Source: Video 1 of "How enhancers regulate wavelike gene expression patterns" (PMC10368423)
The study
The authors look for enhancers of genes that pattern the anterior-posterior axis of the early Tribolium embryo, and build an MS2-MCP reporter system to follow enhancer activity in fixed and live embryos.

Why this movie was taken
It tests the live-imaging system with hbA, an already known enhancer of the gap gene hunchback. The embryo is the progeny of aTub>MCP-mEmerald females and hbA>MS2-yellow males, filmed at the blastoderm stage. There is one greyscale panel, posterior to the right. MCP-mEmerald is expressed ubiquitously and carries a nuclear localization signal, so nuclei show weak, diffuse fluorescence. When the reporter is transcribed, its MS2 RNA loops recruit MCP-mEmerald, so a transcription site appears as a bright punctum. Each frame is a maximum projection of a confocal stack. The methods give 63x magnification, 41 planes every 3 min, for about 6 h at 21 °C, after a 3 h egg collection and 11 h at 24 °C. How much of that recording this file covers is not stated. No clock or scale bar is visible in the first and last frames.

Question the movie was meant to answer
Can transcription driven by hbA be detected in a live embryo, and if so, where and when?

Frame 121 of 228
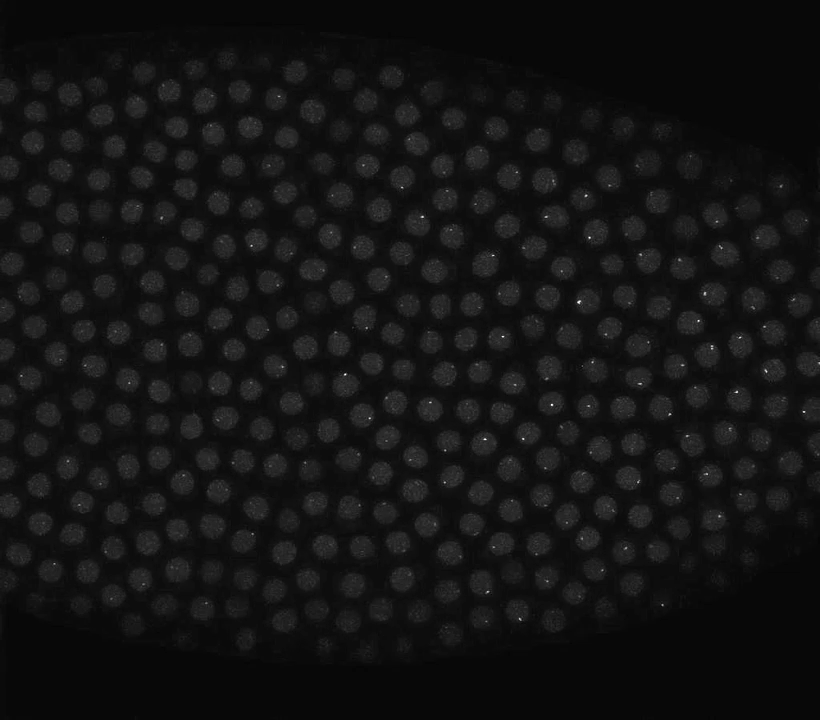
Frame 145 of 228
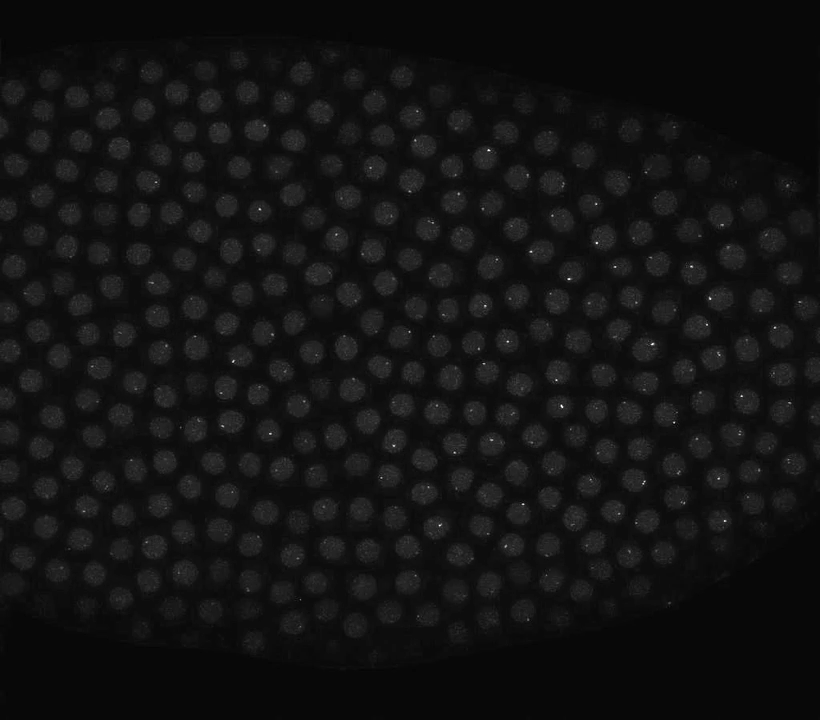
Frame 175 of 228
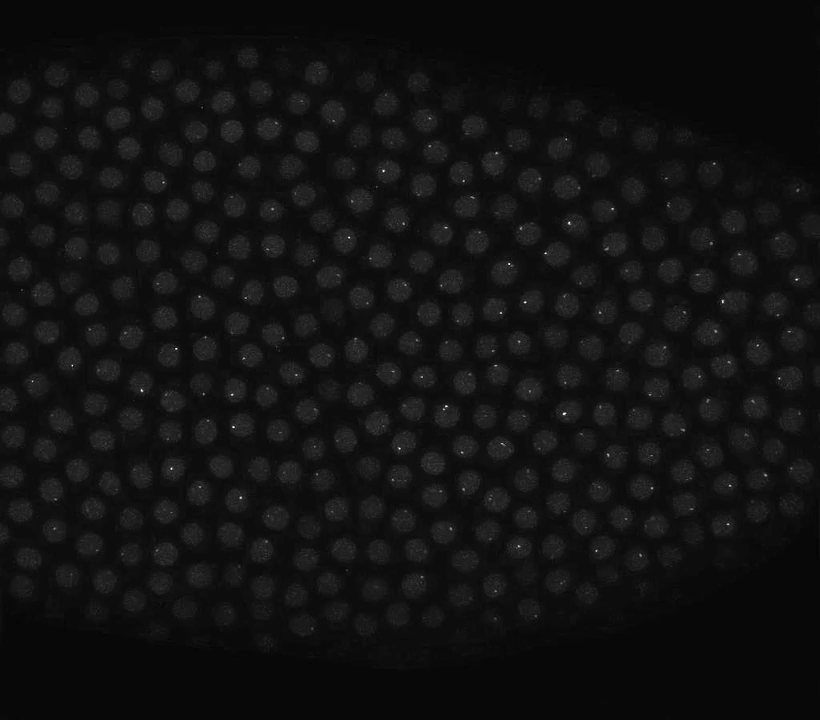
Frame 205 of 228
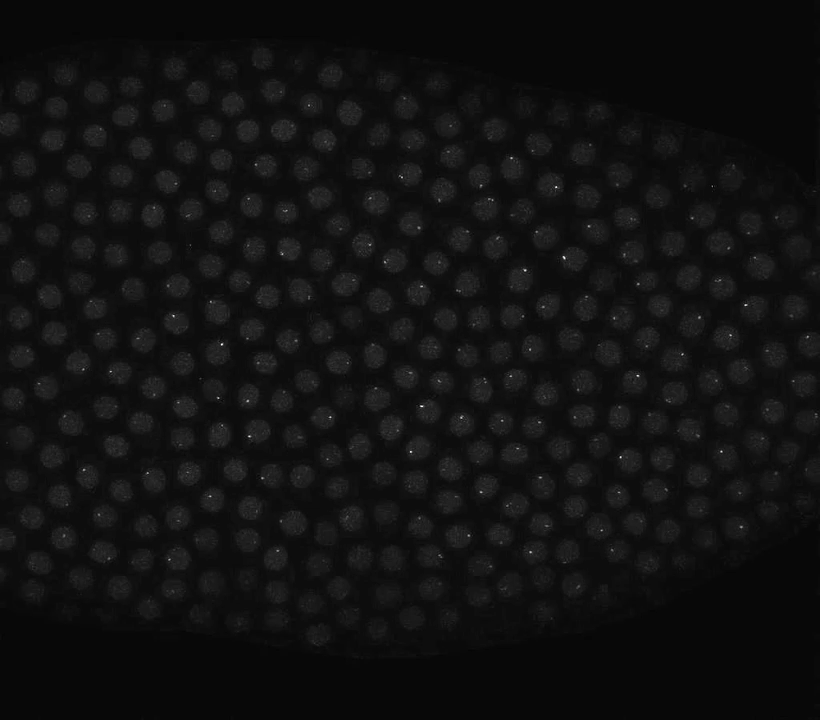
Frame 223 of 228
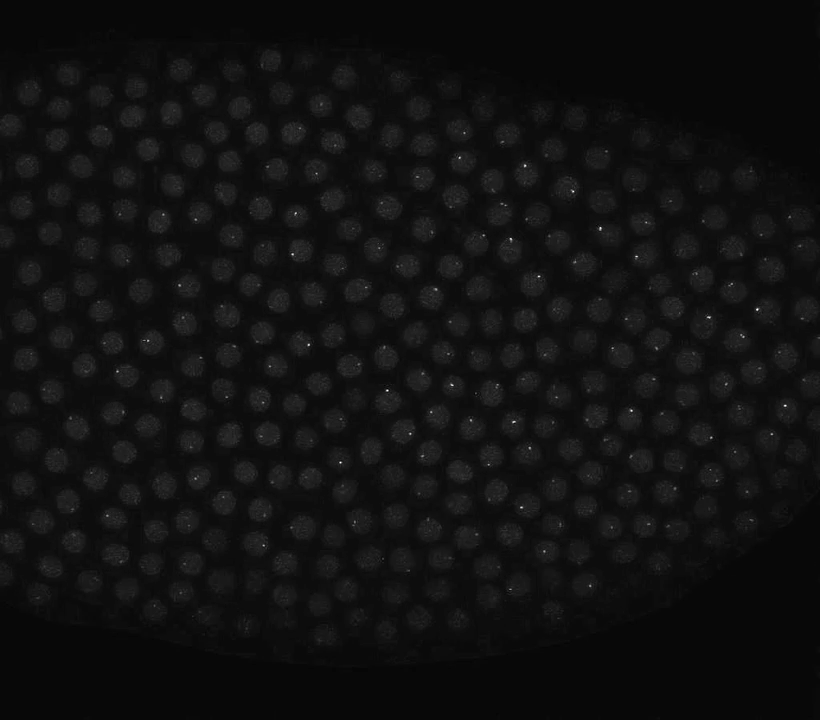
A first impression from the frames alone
The hbA-responsive region extends anteriorly nucleus by nucleus, without a sharp front, while the posterior only partly declines. Seen: mid-embryo nuclei with strong puncta rise from about 7% near frame 91 to about a third by frame 175. Distinct spots then appear farther anterior among quiet neighbours, and strong puncta nearest the posterior fall from about seven in ten to about half. Known: Tribolium gap genes are expressed in posterior-to-anterior waves, and fixed embryos show hunchback clearing from the posterior. Inference: live, the leading side of the wave looks like a graded rise in the probability of being active. Tissue drifts posteriorly meanwhile, so in tissue coordinates the spread is slightly larger than at fixed positions, and fixed posterior bins are refilled with formerly more anterior nuclei. Late dimming and focus could exaggerate the decline.

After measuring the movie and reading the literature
Beetle enhancer wave advances by scattered nuclear bursts
In one live beetle embryo, activity of a gap-gene enhancer spreads forward as a growing share of individual nuclei (45 rising to 90 of 132 tracked) flicker on, with no clear sharp front, while nuclei at the rear fire less often.

Everything here comes from one embryo: no second hbA movie exists in the set, and raw stacks and a bleaching control were unavailable.

In this embryo hbA activity begins as a posterior cap. Over the second half of the recording it appears progressively farther forward, among quiet neighbours, as the first reader said. The file holds 38 distinct images, through which I tracked 281 central nuclei. At fixed positions the mid-embryo active fraction rises from 0.11 to 0.36 between frames 91 and 175, and the most posterior falls from 0.63-0.68 to 0.41 by frame 223. In tracked leading nuclei, 80 of 132 become more active and 16 less; of 87 posterior nuclei, 44 become less active and 16 more. Tissue moves 28-56 px posteriorly, against the spread, so drift cannot cause it. The anterior rise survives without correction, with global correction and in focus; the posterior fall shrinks to 0.70-0.56 in focus, so part is optical.

At the leading side, nuclei ever active double from 45 to 90 of 132, and apparent switch-on rises under all six scoring choices. Slower switch-off is less secure. Puncta may also brighten: 26 of 29 nuclei rise when normalised, but only 1.04-fold uncorrected. The fitted edge is broad, though two time windows do not exclude a sharp one. The flank also retreats before it advances, and the authors' own puncta counts in Video 7 recover without exceeding their starting level. Neighbour coordination is not clear beyond position. The cause of recruitment is untested.

The wave is in the paper: Fig 6E and Videos 7 and 8 plot this embryo, and the text mentions stochastic transcription, then averages it. The per-nucleus decomposition was not found there. The nearest paper opened shows fly eve stripes moving by exchange of bursting nuclei; fly hunchback and zebrafish clock studies show related behaviour. What is left is a beetle gap-gene example with a broad moving edge.

One consequence deserves a check. The paper reads the wave as weakening, tentatively supporting a dynamic enhancer. Nuclear fluorescence drops by a third and no correction is described. Uncorrected, the profile peak falls to 0.53; normalised, to 0.75-0.89. In 65 posterior nuclei raw brightness falls to 0.67 while the ratio to the nucleus is unchanged. Some weakening remains in every version, and the early peak sits at the edge of the field, so this is a lead, not a correction of the paper.

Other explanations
1. Drift carries an existing pattern. Against: drift is posterior, opposite to the spread, and the rise is in tracked nuclei. <3%.

2. Bleaching or normalisation creates anterior activation. For: nuclear signal falls by a third, inflating ratios; the size of the rise shrinks without correction. Against: with an uncorrected threshold 63 of 132 leading nuclei still rise and 16 fall. About 5% as sole cause.

3. Focus or curvature creates the posterior decline. For: the last bin dims most (43 to 25); in-focus fall is only 0.70 to 0.56. Against: the fall remains. Contributor; sole cause about 20%.

4. Re-activation after a division rather than a wave. For: the flank dips and recovers (also Video 7 counts); frame-1 nuclei look enlarged. Against: late levels exceed starting levels at 100-200 px (0.05 to 0.20) and 400-500 px (0.26 to 0.53) while the posterior falls. About 10%.

5. A sharp front hidden by bursting and sparse sampling. For: width intervals include near-zero in two windows. Against: the fraction ever active is also graded from anterior to mid (0.35, 0.55, 0.64, 0.66, 0.97). About 15%.

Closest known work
Nearest: PMC7864633 (opened; Drosophila eve MS2): stripes move as anterior nuclei start bursting and posterior ones go quiet. Same principle. Differs: fly pair-rule gene, sharp one-column boundaries, frequency and amplitude rise with near-constant duration. Left as new: a beetle gap-gene enhancer with a broad, moving front, in one embryo.

PMC10368423 (source, opened): same embryo; the anterior wave as smoothed output, not the per-nucleus decomposition.

PMC6221364 (opened; Drosophila hunchback MS2): probability of an active locus against position and time; boundary steep and fixed within 3 min, whereas here broad and moving.

PMC10802376 (opened; zebrafish her1 MS2): tissue waves made of discrete bursts; an oscillator.

PMC12869515 (opened): Tribolium gap-gene waves; calls for live enhancer imaging and cites this study as tentative.

PMC6329609 (opened by keyword, only references returned; abstract): speed-regulated gap cascade.

Searches found no other Tribolium MS2 study.

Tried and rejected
First segmentation crashed and first tracking broke tracks (130 complete); replaced in a check. Drift, bleaching and focus tested and rejected as sole cause of the anterior rise, kept as part of the posterior fall. Neighbour coordination tested: not clear beyond AP and DV position. Sharpening or broadening of the front: cannot tell. An earlier statement that on/off frequency and not amplitude changes at the leading side was narrowed: paired normalised amplitude rises in 26 of 29 nuclei. Slower switch-off was narrowed: not secure uncorrected. Second puncta rare after the first minutes. runB movie viewed, not quantified.

